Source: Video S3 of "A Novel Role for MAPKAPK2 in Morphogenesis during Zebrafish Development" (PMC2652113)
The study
The authors study epiboly, the process in which the blastoderm spreads over the yolk cell of the early zebrafish embryo. They compare wild-type embryos with embryos from mothers homozygous for betty boop (bbp), a maternal-effect mutation found in a screen, to learn what the gene does in epiboly.

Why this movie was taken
It is part of the basic description of the mutant, to examine the yolk syncytial layer (YSL), a layer of the yolk cell beneath the blastoderm. The YSL was injected with Sytox Green at the 1000-cell stage to label the yolk syncytial nuclei (YSN; bright spots in this greyscale movie). Internal YSN lie below the blastoderm; external YSN lie at its margin. Lateral view: wild type ("wt") left, age-matched bbp right. Embryos were mounted in low-melt agarose and filmed live during epiboly. There are 17 frames; the frame interval, total time and scale are not given. A companion movie shows the animal view.

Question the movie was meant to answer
How are the yolk syncytial nuclei distributed, and how do they move during epiboly, in bbp embryos compared with wild type?

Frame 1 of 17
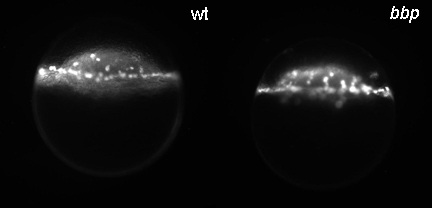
Each embryo is a blastoderm sitting on one large yolk cell, whose surface cytoplasm beneath and around the blastoderm forms the yolk syncytial layer (YSL). Marginal blastomeres create this syncytium by emptying their nuclei into the yolk cell. Sytox Green cannot cross intact membranes, so dye injected into the YSL marks its nuclei and leaves the blastoderm above almost dark.

In normal epiboly, known from other work, the yolk bulges animalward (doming) while deep cells intercalate and thin the blastoderm. The YSL then helps tow the attached enveloping layer vegetally, using yolk microtubules and, later, an actomyosin band. The external nuclei travel with this advance, so they report how the syncytium moves, and the comparison asks whether loss of maternal bbp function changes that.

Both yolk cells have already domed: internal nuclei lie over a convex surface rising into the dark blastoderm, and external nuclei form a belt at the margin. Both belts lie roughly a third of the way from the animal pole, so epiboly is early and similarly advanced. The wild-type nuclei are mostly discrete, with hazy signal extending vegetally, probably dye in YSL cytoplasm. Mutant nuclei look more clumped, with faint rounded bodies below the belt, perhaps out-of-focus nuclei. One frame cannot establish a defect, since dye load and focus may differ.

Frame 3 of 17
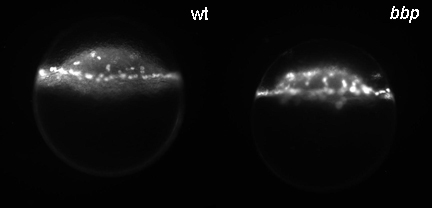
The wild-type yolk cell is still doming: the top of its YSL bulges slightly further into the blastoderm and the uppermost internal nuclei rise with it, while the external belt slips only slightly vegetalward. Doming and the first spreading of the margin therefore overlap here, as expected early in epiboly.

The bbp embryo gives less evidence of movement. Its belt shifts a short way vegetalward at the embryo's edges, but the animal and vegetal outlines shift the same way, by about 1% of the embryo's height, so much of this is the whole embryo settling or rolling slightly in the agarose. What remains is a small advance of the margin on one flank. Against the shifting outline the dome holds its level or rises by a trace, so the sinking animal surface is not evidence of blastoderm thinning. The faint rounded bodies hardly move, and the belt above them keeps almost the same distance, so neither shows local progress of the YSL.

Internal mutant nuclei keep their clumped arrangement, so the crowding persists, though blur may exaggerate it. These displacements are too small to show a difference in epiboly rate.

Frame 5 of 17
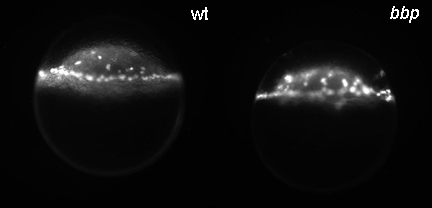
The wild-type yolk cell keeps doming at about its earlier pace: the dome apex and the uppermost internal nuclei rise by another 1% or so of the embryo's height, while the external belt moves vegetalward only slightly. The belt reads more clearly as a row of separate nuclei. Internal nuclei mostly keep their spacing, so they seem to be carried by the rising YSL rather than streaming through it.

The bbp YSL is changing shape. Its flat-topped internal layer becomes a rounder dome, mainly because nuclei on one shoulder move outward and vegetalward while the apex stays about level. The belt beneath that shoulder descends as well, so this stretch of yolk cytoplasm probably carries its nuclei along together. The whole embryo again settles slightly vegetalward, which accounts for part of that descent and for nearly all of the smaller descent at the opposite edge; a small roll could contribute too.

Internal mutant nuclei on the less-moving side now resolve as separate spots, so some earlier "clumping" was probably overlap or blur. The faint rounded bodies have hardly shifted. Nothing yet indicates arrested epiboly.

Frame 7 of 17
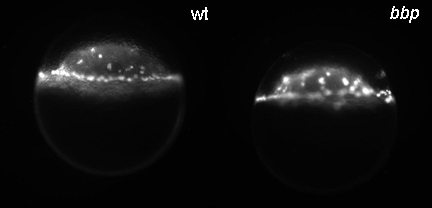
The bbp syncytium is still broadening over the yolk, mostly on the shoulder that was already moving. Nuclei there slide outward and slightly vegetalward, those nearer the centre shift less, and those on the far shoulder barely move. This graded displacement suggests local spreading of the YSL better than a simple roll about the animal-vegetal axis, which should move central nuclei most, though a small tilt could still contribute. The margin descends at both edges, more below the spreading shoulder, and there by more than the embryo's slight overall settling, which supports real but uneven advance. The dome apex holds its level, or gains slightly relative to the settling outline.

The faint rounded bodies make almost no vegetal progress, and the belt above keeps its distance from them. If they are external nuclei beyond the main belt, neither they nor the nearby belt are visibly advancing on this face.

Wild-type doming continues at its earlier pace: the highest internal nuclei rise by 1-2% of the embryo's height and the external belt slips slightly vegetalward as an even row. Neither embryo shows arrest or a clear difference in epiboly rate.

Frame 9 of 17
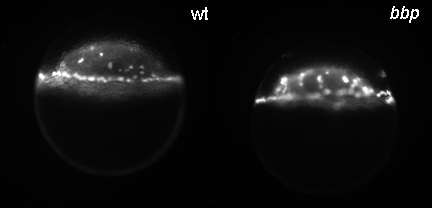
The bbp yolk syncytium is still changing shape, but its margin shows almost no net advance. Central internal nuclei rise slightly toward the animal pole while nuclei near the spreading shoulder continue to slide outward. The belt drops a little at both edges, but the vegetal outline drops by the same small amount, so the embryo's settling can account for it. Rising nuclei suggest that the yolk surface is still doming, although the apex itself barely moves. The belt facing us stays about level, so a slight tilt could be lifting the nuclei on this side and hiding some marginal advance. Neighbouring nuclei shift in a graded way rather than streaming past each other, consistent with passive carriage by expanding YSL cytoplasm. The faint bodies do not visibly move.

The wild-type YSL behaves more evenly: its dome keeps rising, internal nuclei rise with it, and the external belt descends slightly, remaining a regular row. So far the visible difference is nuclear arrangement, with mutant nuclei larger or more crowded, rather than a clear difference in epiboly rate.

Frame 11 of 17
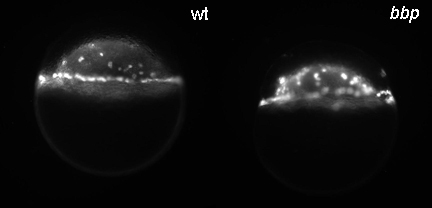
The bbp margin begins to change shape at one edge: below the spreading shoulder it steps inward and slightly vegetalward, mostly in the second half of the interval, while the opposite edge stays almost in place. The shoulder nuclei above move slightly outward instead, so a simple sideways shift cannot explain the step. One possibility is local contraction of the yolk margin. In normal embryos, known from other work, an actomyosin band tightens the margin only after it passes the equator; this margin has not reached it. Actin is unlabelled and a tilt remains possible, so this is only a guess.

The mutant dome now rises slightly, with central nuclei moving animalward and a little toward the same shoulder. Continued doming or yolk displaced by a tightening margin could do this. The faint bodies still barely move.

The wild-type dome rises about as much, and its belt stays even, with no inward step at either edge.

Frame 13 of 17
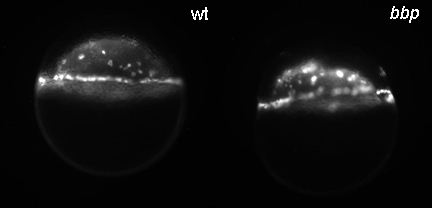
The bbp yolk cell loses its regular dome. First the margin on the spreading flank steps further inward and vegetalward; then, abruptly, it swings back outward while the YSL above it heaves. Internal nuclei leave that shoulder and crowd animalward into a hump, hazy signal extends beyond the former dome outline, and the top beside it sinks while a central nucleus drops. Doming should raise the whole surface, so the internal YSL is probably being gathered toward one place, with yolk displaced beneath it; a contraction or the recoil of a weakened YSL could do this. Membrane and actin are unlabelled, so neither constriction nor rupture is shown.

The shoulder the nuclei left thins into scattered small spots. Inward movement followed by release fits a transient local contraction of the margin; in a companion transmitted-light movie of this mutant, one flank of the margin likewise indents and recovers. The opposite margin and faint bodies barely move, so a whole-embryo tilt explains this poorly.

The wild-type YSL keeps its smooth dome and even belt, and its internal nuclei go on rising slowly. The genotypes now differ in the shape of the yolk cell, not merely in nuclear crowding.

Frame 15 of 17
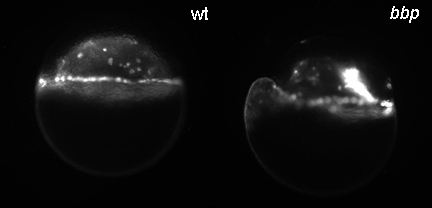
The bbp yolk cell is failing mechanically. Its internal nuclei first sweep away from the humped flank and pack together near the top, then slide down the opposite shoulder as one dense mass reaching the margin, leaving much of the dome nearly bare. Such coherent transport suggests that YSL cytoplasm is contracting or recoiling; the mass's brightness probably reflects crowding, though released DNA could add to it.

The yolk surface on the formerly spreading flank first bulges slightly outward. In the second half of the interval the margin there pulls sharply inward and yolk balloons outside it as a rounded lobe, so the visible width of the margin falls by roughly a quarter. Contraction at the margin squeezing yolk outward would fit; collapse of a weakened YSL with pressure-driven bulging remains possible. The lobe's outline is continuous, so no open rupture is visible there. Wavy streaks beneath the facing belt grow stronger; fainter ones were present earlier and also mark the wild-type YSL, so they may be ordinary cytoplasm now bunched together. The blastoderm begins to tip away from the lobe.

The wild-type dome continues its slow rise with an even belt, making this a failure specific to the mutant embryo here.

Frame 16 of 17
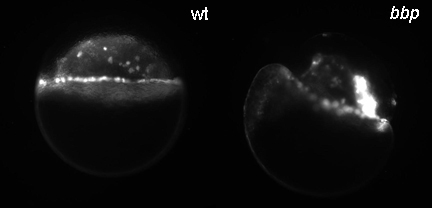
The bbp yolk is now pushing its blastoderm over. The lobe outside the collapsed margin swells and climbs animalward, while the belt of external nuclei swings from nearly level to steeply oblique, rising along the lobe and dropping on the opposite side. The spots at the animal pole and far edge of the blastoderm shift in the same rotational sense, but the vegetal yolk outline hardly moves. The cap therefore tips relative to the yolk, so belt descent on the far side is not epiboly.

The far margin also draws inward, by about 5% of the embryo's width, with yolk bulging just beneath it. Indentation at both edges favours contraction around the margin, squeezing yolk past it, although a weak YSL yielding to pressure could look similar. The remaining dome narrows and pulls into a peak trailing a thin strand, perhaps cytoplasm under tension. The dense nuclear mass turns by about 20 degrees in the same sense as the belt and keeps its lower end at the margin, so it is mostly carried round with the cap rather than sliding further through the YSL. The lobe's outline remains continuous, so the yolk cell has not visibly burst.

The wild-type YSL shows only its slow, continuing doming.

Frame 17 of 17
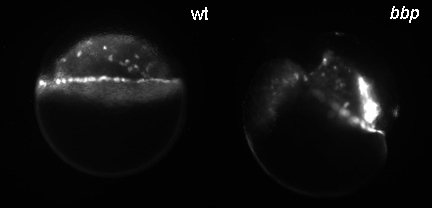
The bbp yolk cell keeps deforming, and its blastoderm tips further: the spots at the animal pole and far edge rotate in the same sense, and the external nuclear belt steepens. A sharp cleft separates the yolk lobe from the remaining dome, with the thin strand running from the dome's peak down toward it. This fits continued squeezing at the collapsed margin, although yielding of a weak YSL could also fold it this way.

At the far margin, belt nuclei crowd into a thin, stretched line. The dense nuclear mass lengthens slightly and moves vegetalward along with the tipping belt. The far margin is drawn further inward, and the yolk flank beneath moves inward with it but still bulges a little beyond it, so the indentation on that side persists.

The lobe's crisp rim fades, while the rim farther vegetal stays sharp. The scattered spots already in the lobe now stand out as a hazy, granular band. Local breakdown of the yolk surface is possible, and in a companion transmitted-light movie the ballooned bbp yolk turns granular and blebs; refocusing as the lobe turns could do the same here.

The wild-type YSL shows only its slow doming. The mutant yolk cell has thus lost its shape before its margin reached the equator, dragging its nuclei with it.

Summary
The yolk syncytial layer (YSL) is a shared cytoplasm on the yolk cell surface. As the yolk domes and the blastoderm spreads, its nuclei report how this surface moves. No time scale is given, so times are frame numbers.

In wild type, doming is steady from frame 1 to frame 17: the YSL apex rises by about 8% of the embryo's height, carrying internal nuclei with it. The margin descends about 4-7% at the embryo's edges, while the belt facing us levels off after about frame 8. The external nuclei, initially irregular, form a narrow, nearly single-file belt.

The bbp embryo also starts epiboly: through about frame 10 its dome rounds and its margin descends, although roughly half of that descent is the whole embryo settling. One margin edge steps inward by frame 11, further at frame 12, then swings back as the internal YSL humps on that flank (frame 13). By frame 15 internal nuclei have packed into a dense mass on the opposite shoulder, the margin has pulled in, and yolk balloons outside it. By frame 17 both edges are indented, the visible width of the margin has fallen by about a third, and the blastoderm and belt have tipped. Constriction at the margin fits best, but a weak YSL yielding to pressure remains possible, and rupture is not clearly shown.

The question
The movie answers this partly. Both embryos have internal nuclei over the dome and an external belt at the margin, so bbp does not grossly prevent nuclear placement (frame 1). Early movement is broadly similar: nuclei shift gradually and the margins advance by a few percent of embryo height, unevenly in bbp (frames 1-10). Mutant nuclei look larger or more crowded, and their belt is less regular, but focus and dye load could contribute. The clear difference comes later: mutant internal nuclei are swept together and the belt is tilted as the yolk cell deforms (frames 13-17), while wild-type nuclei stay orderly. Only one embryo per genotype is shown here, filming ends before the margin reaches the equator, and blur prevents counting. The animal-view companion movie agrees: bbp internal nuclei stay spread, then gather rapidly into a small patch.

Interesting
1. Mutant internal nuclei collapse into one mass away from the hump (frames 13-15). YSL cytoplasm may recoil or contract as a connected sheet; I am fairly confident of the coherent transport, because the animal view shows it too, and less so of its cause. Image F-actin and membrane live, cut the cortex by laser, and locally inhibit myosin.

2. Failure begins on the mutant flank that spread most, after its margin stepped inward and released (frames 5-13). Early local contraction could seed collapse. In other work, loss of Nrz releases calcium in the YSL, and the actomyosin ring then contracts prematurely and squeezes the embryo (PMC4632309). Local weakness, agarose pressure, the injection site or light damage could also choose the site; confidence is low. Film many embryos, including uninjected ones, with a dorsal marker and calcium and actomyosin reporters.

3. Wild-type external nuclei align into a thin belt, most of it by about frame 10, while the margin advances only a few percent. The external YSL is known to contract as epiboly begins (PMC12132318), which could gather the nuclei before much vegetal movement. I am fairly sure of the pattern, although tilt or focus could sharpen it. Track nuclei in three dimensions and perturb yolk microtubules or actin.

